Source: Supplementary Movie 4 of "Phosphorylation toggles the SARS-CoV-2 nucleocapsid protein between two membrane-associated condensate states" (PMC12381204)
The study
The authors rebuild in vitro, without cells, condensates (droplets) of the SARS-CoV-2 nucleocapsid protein N and viral RNA, and test how phosphorylation of N affects their material properties and their behaviour at membranes. Membranes are modelled by giant unilamellar vesicles (GUVs) of DOPC, DOPE, DOPS and Ni-NTA lipids, which can carry His-tagged fragments of viral membrane proteins.

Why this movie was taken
It is one of six conditions (N or phosphorylated N; GUV with no protein, Nsp3 fragment or M fragment). Here condensates of phosphorylated N (pN, 40 µM) and RNA of the first 1000 bases of the viral genome (300 nM) are held by optical tweezers and brought to a GUV coated with GFP-tagged Nsp3 residues 1-111. The GUV is at the centre of the field. Single-panel widefield imaging, greyscale; it looks like transmitted light, so no colour reports a marker. 2 frames per second; the printed clock (read as min:s) runs from 00:00 to 03:01. Scale bar 10 µm.

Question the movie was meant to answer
How, if at all, do the condensates and the GUV surface interact over time?

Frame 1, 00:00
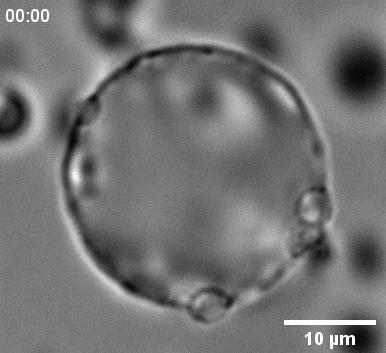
The system is a cell-free model of a viral protein droplet meeting a viral-protein-coated membrane. Phosphorylated N (pN) and RNA from the start of the viral genome bind each other multivalently and separate into dense droplets. The GUV stands in for the membrane of the viral replication organelle, with His-tagged Nsp3 1-111 held on its outer leaflet by Ni-NTA lipids. In infected cells Nsp3 sits in the pores of double-membrane vesicles, and its N-terminal Ubl1 domain binds N. Phosphorylation generally makes N condensates more fluid, so the experiment asks whether a pN droplet ignores this surface, sticks as a bead, or spreads and wets it. The outcome depends on the balance between adhesion, droplet surface tension and membrane stiffness.

At the start the vesicle is intact, roughly 29 µm across, with a continuous, mostly rounded contour. Blurred dark bodies around it are probably free condensates above or below the focal plane. The membrane is not bare: its outline is uneven, with thickened stretches, an elongated lens-like body along one flank and rounded bodies about 4 µm wide embedded in the rim. These may be condensates that attached before recording, but small lipid vesicles or membrane buds would look similar without fluorescence. No spreading can yet be claimed.

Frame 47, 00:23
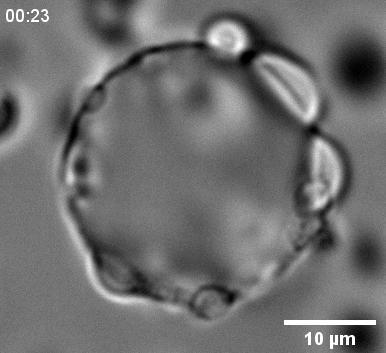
The pN–RNA condensates now adhere to the Nsp3-coated membrane and partially wet it within seconds, behaving as liquids. Contact is not automatic: a droplet held beside the clump on the lower flank from 00:05 to 00:08 stays round and is moved off by 00:09. At 00:10 a droplet, probably the same one, lands on smoother membrane above the clump and is a cap by 00:11. A larger one touches nearby at 00:11 and is a lens by 00:13, and a third, on the opposite flank, goes from bead to lens between 00:14 and 00:17. Later droplets fuse with these caps: one enlarges the smaller cap at 00:16–00:18, and two feed the larger, which is pear-shaped at 00:20 and relaxes into a single smooth cap about 10 µm long by 00:23. The newest droplet remains nearly round.

Adhesion, probably pN–Nsp3 binding plus possible lipid contacts, pulls contact area outward, while droplet surface tension stops a thin film forming. The membrane yields too: it kinks at contact lines, flattens beneath the caps and bulges around the lens on the opposite flank. The tweezers explain delivery and could contribute some force, but not easily the lasting caps. In the companion movie of a bare GUV, pN droplets held at the membrane stay round, which favours Nsp3 as the adhesive partner.

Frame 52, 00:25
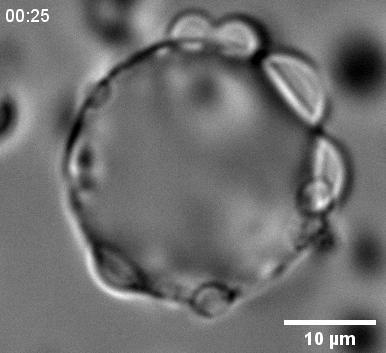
The membrane keeps recruiting pN–RNA liquid, and droplets that looked like beads are turning into wetting caps. The droplet that was still nearly round at 00:23 flattens against the vesicle into a dome by 00:24, so its roundness was an early stage of contact rather than weak adhesion. Another droplet, about 4 µm across, then arrives beside it, probably delivered by the tweezers. It is still round at 00:24, but by 00:25 it has a broad base on the membrane and the gap between the two has closed, leaving a notched pair. This looks like the start of coalescence, with surface tension beginning to widen a liquid neck, although close contact or partial overlap would look similar until the notch relaxes.

The two older caps keep their shape and stay separate from each other across a short kinked stretch of membrane, so adhesion alone has not spread them into one layer. The vesicle remains intact.

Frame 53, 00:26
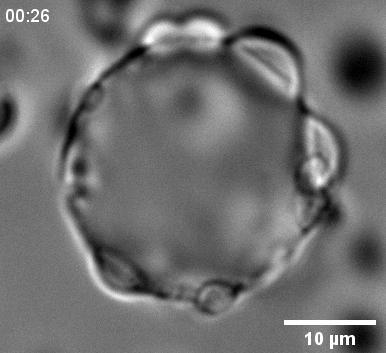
The attached pN–RNA caps are mobile: within about a second they travel together around the vesicle, so wetting has not anchored them in place. The coalescing pair and the larger cap move roughly 3–4 µm along the rim, and the smaller cap and the dark clump beyond it follow by about 3 µm in the same order. The large cap tilts as it goes, keeping its base against the membrane. Bodies on the far side barely shift, so this is not simple rigid rotation. More likely the fluid bilayer flows and shears, carrying droplets and bound Nsp3 along. The tweezers probably drive this by pulling on the newest material, although local flow could contribute.

Meanwhile the notched pair becomes lower, with a shallower notch and a continuous base, which strengthens the case for coalescence, although focus also changes there. The two older caps and the pair still meet at pinched junctions without fusing, and the vesicle stays intact.

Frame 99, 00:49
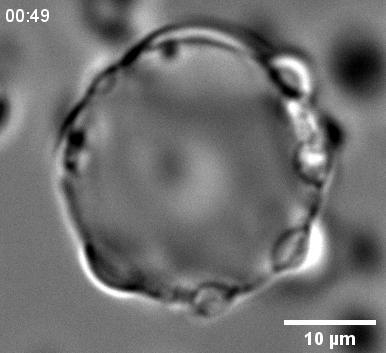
The pN–RNA caps fuse into a broad lens, which keeps being fed. By 00:30 the notched pair and the large cap have merged into a single smooth lens about 15 µm long. Their pinched junction was therefore only a delay, and the earlier picture of caps staying separate no longer holds for these two.

Over the next 20 s the lens takes up further droplets at both ends. One lands between it and the smaller cap at 00:35 and is gone by 00:37, another flattens just beyond its far end at 00:38–00:40, and a round one touches that end at 00:41 and is absorbed by 00:45, leaving a small dark spot. Despite this added liquid, the lens bulges outward less and its inner edge becomes diffuse. Probably the liquid is spreading over the curved membrane above and below focus, with the bilayer bending inward beneath it, although drift of the cap out of focus could mimic part of this.

Another droplet sits as a dome between the lens and the smaller cap by 00:49. That cap turns granular and stays unmerged, perhaps because of trapped membrane or vesicles. On the lower flank a lens-shaped body also becomes distinct, with no droplet seen landing there. The GUV remains intact.

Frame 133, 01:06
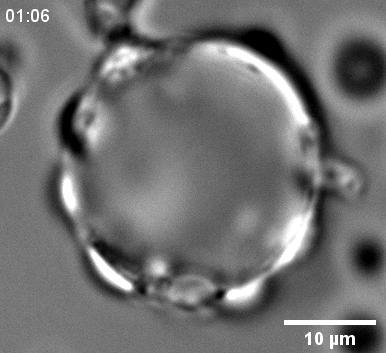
The pN–RNA liquid now wets the Nsp3-coated vesicle at many sites, so adhesion is not special to one patch. The dome beside the large lens flattens by 00:52 and seems to join it, leaving a dark spot that fades over about 10 s. On the lower flank a small droplet lands at 00:51 and a larger one at 00:53, and by 00:58 the larger has collapsed into the lens-shaped body there. A droplet reaches the opposite flank at 00:56, still domed at 00:57 and lens-like by 01:00; others land on the upper flank at 00:59 and near the vesicle's base at 01:02, then flatten too. Spreading within about 4 s suggests low viscosity and strong adhesion, probably with the tweezers supplying material site by site.

The granular cap, which I called unmerged, roughly halves by 00:57 and is a small pale body at the tip of the lens by 01:05. Meanwhile an irregular body grows outward beside it. Perhaps wetting gathers slack bilayer or trapped vesicles and expels them, but a non-coalescing aggregate would look similar.

At 01:06 the whole field leaves focus for a moment, which gives the rim its sudden contrast, so nothing new should be read from that instant. The GUV stays intact, with pinched gaps between several patches.

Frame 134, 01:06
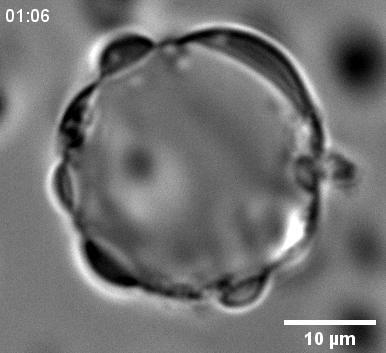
The pN–RNA condensates probably did not change in this half-second. Contrast flips along the whole rim, and the free droplets blur or sharpen at the same moment, as expected from a refocus. The new plane does show the wetting state better, because many patches now have two resolved edges.

The pN–RNA liquid sits in separate lenses, each bounded by a curved outer surface and a flatter inner edge, presumably the bilayer. The largest is about 17 µm long and 3 µm thick, and others are about 5–7 µm long. Where lenses end, the contour pinches, giving the vesicle a scalloped outline. This fits partial wetting: adhesion and droplet surface tension pull on the contact line, and slack membrane flattens beneath the liquid.

One patch still has a granular interior, and the irregular body remains attached outside, so some material may be trapped membrane or non-coalescing aggregate. The GUV is intact.

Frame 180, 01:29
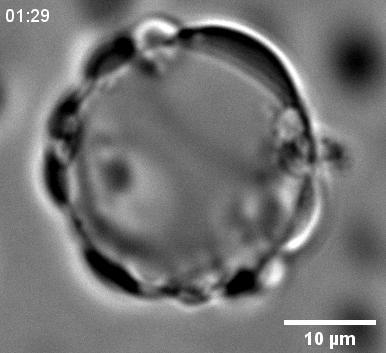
The Nsp3-coated vesicle keeps taking up pN–RNA liquid, now mainly at the gaps between existing lenses, as condensates arrive one by one, probably tweezers-delivered. A droplet beside the irregular body at 01:10 is gone by 01:14, and the flank just below it bulges into a lens, about 7 µm long, that smooths by 01:18. Its inner edge becomes a nearly straight chord, suggesting that the bilayer is pulled flat beneath the liquid. A droplet at the upper pinch at 01:13 is absorbed by the large lens within about 3 s, leaving a dark spot that fades by 01:22; another sits there at 01:29.

Around the base, spreading speed depends on the exact site. Droplets landing in the gaps on either side of the granular basal patch at 01:20, 01:21 and 01:27 lose their round shape within about a second and leave only thin pale crescents. Yet one that arrives at 01:17 on the other side of the basal lens stays round to 01:25 and is only slightly elongated by 01:29. Crowding of the region therefore does not explain the delay; local slack membrane, free Nsp3 or a position above the focal plane might. The neighbouring lens looks shorter and blockier, now flanked by new material on both sides. Pale rounded bodies persist inside the rim, possibly membrane folds or buds. The GUV remains intact, with lenses still separate.

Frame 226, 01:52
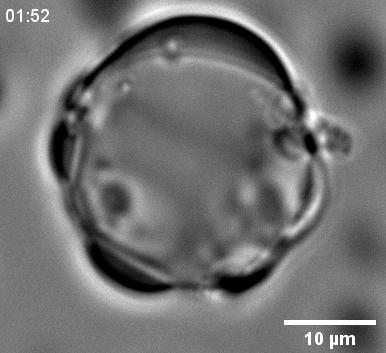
The pN–RNA layer is coarsening: neighbouring lenses fuse into fewer, larger ones, as expected for liquids lowering their surface energy. The droplet at the upper pinch is joined at 01:31 by a second one landing on the lens beside it. Both are collapsing by 01:33, and by 01:37 the two lenses form one body with a smooth outer edge, so the pair probably bridged them. A small granule stays at the old junction on the inner edge, perhaps trapped membrane. Small condensates then land at the next pinch, by the pale body, at 01:33, 01:38 and 01:46. The lens extends past that body soon after the last, spanning roughly 24 µm by 01:52, so the growth is at least partly fed. Its opposite end stays continuous down to the irregular body until 01:52, then is interrupted within half a second as a condensate seems to land there and the nearby rim moves about 1 µm. Refraction by the newcomer or a brief pull explains so sudden a gap better than slow loss of liquid.

The droplet that stayed round near the base vanishes by 01:32 as the adjacent lens lengthens, so its slow wetting was a delay, not saturation of the surface. The lens across the base from it grows to about 10 µm over a nearly straight inner edge, consistent with bilayer held taut beneath it. Wetting remains partial, and the GUV is intact.

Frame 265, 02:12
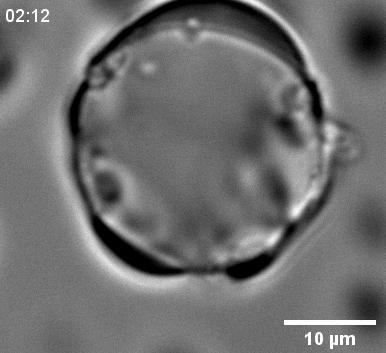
The pN–RNA liquid continues to fill gaps on the Nsp3-coated membrane through frequent small deliveries. A small condensate lands at the tip of the large lens at 01:54, and by 01:56 the dark strip beside the irregular body is continuous again, so the break there lasted only about 4 s. A condensate about 4 µm across reaches the same stretch at 01:59 and a smaller one follows at 02:01. Both are gone by 02:02, and a thin lens about 5 µm long lines that stretch by 02:05 and persists.

The gap between the two basal lenses receives condensates at 01:55, 02:02 and 02:07. Each loses its bright round form within one to three seconds, and those at 01:55 and 02:07 move from the outer to the inner side of the rim within about half a second. Yet the lenses stay separate at 02:12. The liquid may spread over the vesicle surface out of the focal plane, or join one side only. Further condensates land on the lower flank at 01:56 and by the irregular body at 02:10. Elsewhere coarsening has slowed: the large lens keeps its span of about 23 µm and its trapped granule.

At 02:12 the upper-flank lens looks thinner and the bulge below the irregular body straighter, but the whole field jumps by nearly 3 µm in that half-second and focus changes, so spreading or membrane tightening need not be involved. Wetting remains partial and the GUV intact.

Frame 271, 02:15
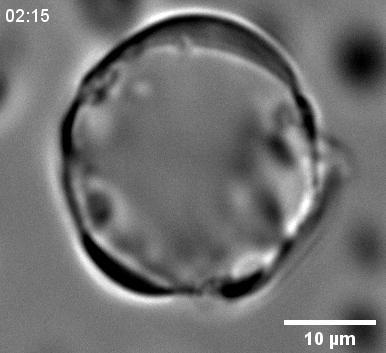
The pN–RNA lenses probably did not change in these three seconds. At 02:13 the whole contour and the free condensates change appearance together, then recover by 02:14, as a focus excursion would produce; the vesicle and surrounding droplets also shift together by about 2 µm, so this is field drift rather than membrane motion. After the return, the large lens, its trapped granule and both basal lenses have nearly their former shapes, so the wetting geometry is stable on this timescale.

The excursion shows that the attached liquid has three-dimensional shape. At the other plane the upper lens ends in an angular shoulder, and the gap between the basal lenses holds small granular or ring-like bodies. These could be membrane buds, trapped vesicles or remains of the condensates delivered there, which have not drawn the two lenses together. Wetting remains partial, and the GUV is intact.

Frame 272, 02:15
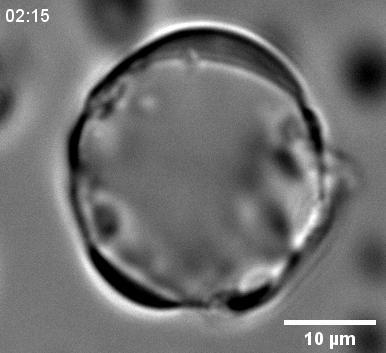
The pN–RNA layer on the Nsp3-coated vesicle did not visibly change in this half-second. The vesicle, its attached lenses and the free condensates around it all shift together by roughly 1.7 µm, so this is movement of the field or stage, not of lenses along the membrane as at 00:26.

The large lens keeps its span, its curved inner edge and its trapped granule. The two basal lenses also keep their tapered ends, with the same thin, granular stretch between them. That this gap stays open without drawing the two liquids together supports a locally stable arrangement, in which adhesion, droplet surface tension and membrane tension are probably near balance. Small membrane buds or aggregate in the gap could also be keeping the lenses apart. Half a second is too short to rule out slow coarsening. Wetting remains partial, and the GUV is intact.

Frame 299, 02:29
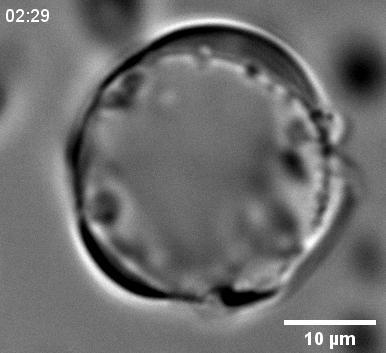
The Nsp3-coated membrane changes shape as more pN–RNA liquid arrives. A droplet about 3–4 µm across touches the pinch between the large lens and the lens beside the irregular body at 02:17. By 02:20 it has gone and the large lens reaches further past the pinch, so it was probably absorbed. A second, smaller one lands there at 02:20, leaving a dark spot on the lens's inner edge that fades by 02:24. A third lands on the smaller lens at 02:26 and is a dome by 02:27.

From that contact the smaller lens loses its compact shape. At 02:29, half a second to a second after another small condensate comes close to this flank, a row of fine granules lines the large lens's inner edge and the adjoining flank. Wetting may be gathering slack bilayer into buds or short tubes, as membrane nanotubes form in other condensate–GUV systems (PMC9965763), though fluorescence would be needed to exclude trapped vesicles or small spreading droplets. At the same time the trapped granule, the upper opposite flank and the inner bodies near the arriving material move 1.5–2.5 µm toward it, while the basal gap and free condensates stay still. The vesicle is therefore being pulled and sheared, probably by trapped liquid.

The 02:15 balance was therefore easily disturbed. The basal lenses remain separate and the GUV intact.

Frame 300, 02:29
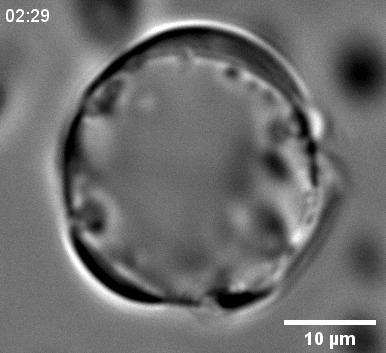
The Nsp3-coated vesicle recoils within this half-second, and its wetting lenses ride along. The large lens's trapped granule and the pinch near the irregular body move almost 2 µm toward the opposite flank and the lower-flank lens about 1 µm, while the gap between the basal lenses and the free condensates stay almost still. Field drift is therefore excluded. Nearly every part ends within about 0.4 µm of where it was at 02:28, so this is elastic return from a brief pull, with the vesicle pivoting or shearing about a base that is probably held. Release or movement of tweezers-trapped liquid probably explains it, though local flow could too.

The granules along the large lens's inner edge now look fewer and rounder, and the flank lens has a thin dark tail. Tilting of the rim during the pull could explain part of this, so my suggestion that wetting gathered fresh membrane buds remains tentative. A rounded body inside the opposite flank moves with the pinch beside it and appears joined to it, as an inward membrane bud would. The lenses do not visibly fuse, and the GUV stays intact.

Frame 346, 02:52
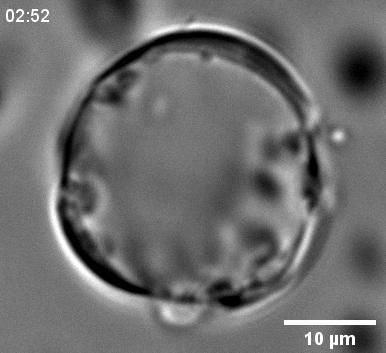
The Nsp3-coated vesicle keeps recruiting pN–RNA liquid and becomes rounder as its flank is wetted. A condensate lands on the straightened lower flank at 02:31 and is gone by 02:33, and the angular bulge there subsides over the following seconds, consistent with liquid and membrane relaxing together. Others touch the pinch below the large lens at 02:37, 02:48 and 02:51, and each is gone or flattened within about 1–3 s. Meanwhile the thin, beaded tail on the flank thickens into a continuous spindle about 7–8 µm long, so it probably takes up some of this liquid.

A droplet about 4 µm across lands in the long-open basal gap at 02:43, yet is still domed at 02:52: slower spreading than at most sites, perhaps hindered by granules there, although it lies at a different focus. The adjacent basal lens becomes granular.

The 02:51 arrival pulls the vesicle up to about 2 µm toward it for half a second before it recoils. Across the interval, more lastingly, the lenses, trapped granule and inner bodies turn by 1.5–2 µm the same way around the vesicle while free condensates stay put. Unlike the earlier shear and pivoting, this resembles whole-vesicle rotation, probably driven in small steps by droplet delivery. The large lens's row of granules vanished by 02:33, weakening my suggestion of lasting buds there. The GUV remains intact.

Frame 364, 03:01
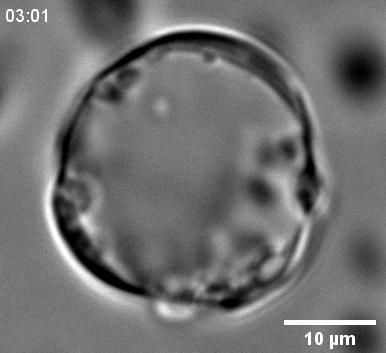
The pN–RNA liquid fills another gap as condensates are fed into and beside the large lens, probably by the tweezers. A small condensate just outside the pinch at 02:52 is at the membrane by 02:53. By 02:55 it has disappeared and a narrow dark bridge links the large lens to the flank spindle. The bridge persists, so the two have probably joined. Two more condensates land on the large lens: one at 02:56 flattens at once and has merged by 02:58, and a smaller one at 03:00 leaves only a trace by 03:01. Fusion into existing liquid is thus fast, about as fast as the quickest wetting of bare stretches early on, so the slow basal droplet is the exception.

At 02:54, 02:56 and 03:00 the vesicle shifts about 1–1.5 µm toward the arriving material, then recoils while free condensates stay still; after the first two pulls it returns to within about 0.1 µm. This looks like elastic tugging by trapped liquid. The granular patches change with these shifts, so they need not be remodelling.

The basal droplet flattens only partly, showing slow wetting rather than none. The movie ends with an intact GUV lined by large, partially wetting pN–RNA lenses. In the companion movies pN droplets stay round on a bare or M-fragment-coated GUV, so this wetting probably needs Nsp3.

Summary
Phosphorylated N (pN) and viral RNA form liquid droplets that adhere to a vesicle whose outer leaflet carries Nsp3 1-111. Adhesion spreads each droplet, while its surface tension keeps it a lens and the soft bilayer bends underneath. At 00:00 the vesicle was intact and already carried some rounded bodies on its rim. A droplet held beside a clump until 00:08 did not attach, but from 00:10 droplets, probably tweezers-delivered, landed on the membrane and usually became caps within 1–4 s. Around 00:26 caps slid about 3 µm along the rim, so wetting had not anchored them. By 00:30 several had merged into one lens about 15 µm long. By 01:06 separate lenses lined much of the rim, with pinched gaps between them. Later droplets filled gaps or joined lenses: two lenses fused at 01:31–01:37 as two droplets landed at their junction, and the largest spanned about 24 µm by 01:52. Several condensates landed in the gap between the basal lenses without visibly joining them. From about 02:29, arriving material repeatedly tugged the vesicle by 1–2 µm and it recoiled; it also turned slowly. At 03:01 it was intact, with extensive but incomplete wetting.

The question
The condensates and the GUV surface do interact: pN–RNA droplets adhere, partially wet the Nsp3-coated membrane, fuse there and deform it. The movie answers this clearly for this condition. Key evidence is the droplet flattening at 00:10–00:17 and 00:23–00:24, the merging by 00:30 and at 01:31–01:37, and the lenses with curved outer edges and flatter inner edges at 01:52 and 02:15. Complete wetting is not shown, because lenses keep thickness and gaps remain, although very thin films would be invisible. The companion movies narrow the cause. On a bare GUV, and on one carrying the M fragment, pN droplets stay round and can be pulled off, so the Nsp3 fragment is probably needed for wetting. Unphosphorylated N droplets do stick to an Nsp3-coated GUV, but the larger one forms a dome over several seconds and sinks out of focus without a spreading layer in a 38 s movie. Nsp3 therefore seems to provide adhesion, in line with N binding its Ubl1 domain (PMC9938351), and phosphorylation the fluidity to spread, in line with less viscous N condensates (PMC11180338). Each comparison rests on one vesicle of different size and probably different tension.

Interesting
First, granular and rounded bodies recur beside lenses and are prominent near the base at 03:01. Wetting may gather slack bilayer into buds or tubes. I have low confidence, since similar bodies existed at 00:00, freshly absorbed droplets leave dark spots for seconds, and focus and tugging alter them. Confocal imaging of labelled lipid and pN, at controlled membrane tension, would test this.

Second, pinched gaps delay fusion, and arriving droplets can apparently bridge them (01:29–01:37, 02:53–02:55), yet droplets landing in the basal gap at 01:55, 02:02 and 02:07 did not. The stretch between lenses may be a barrier set by membrane bending, depleted free Nsp3 or trapped material. I am fairly confident of the delay, but not of its cause. FRAP and imaging of Nsp3-GFP in gaps and under lenses, with varied Nsp3 density, could separate these.

Third, spreading time varies by site: most droplets flatten or fuse within 1–4 s throughout the movie, but one stays round beside a basal lens from 01:17 to about 01:30 and another stays domed from 02:43 to 03:01. Local membrane state or focal depth, rather than ageing of pN, probably sets this. I have moderate confidence; repeated deliveries of size-matched droplets at fixed focus would test it.

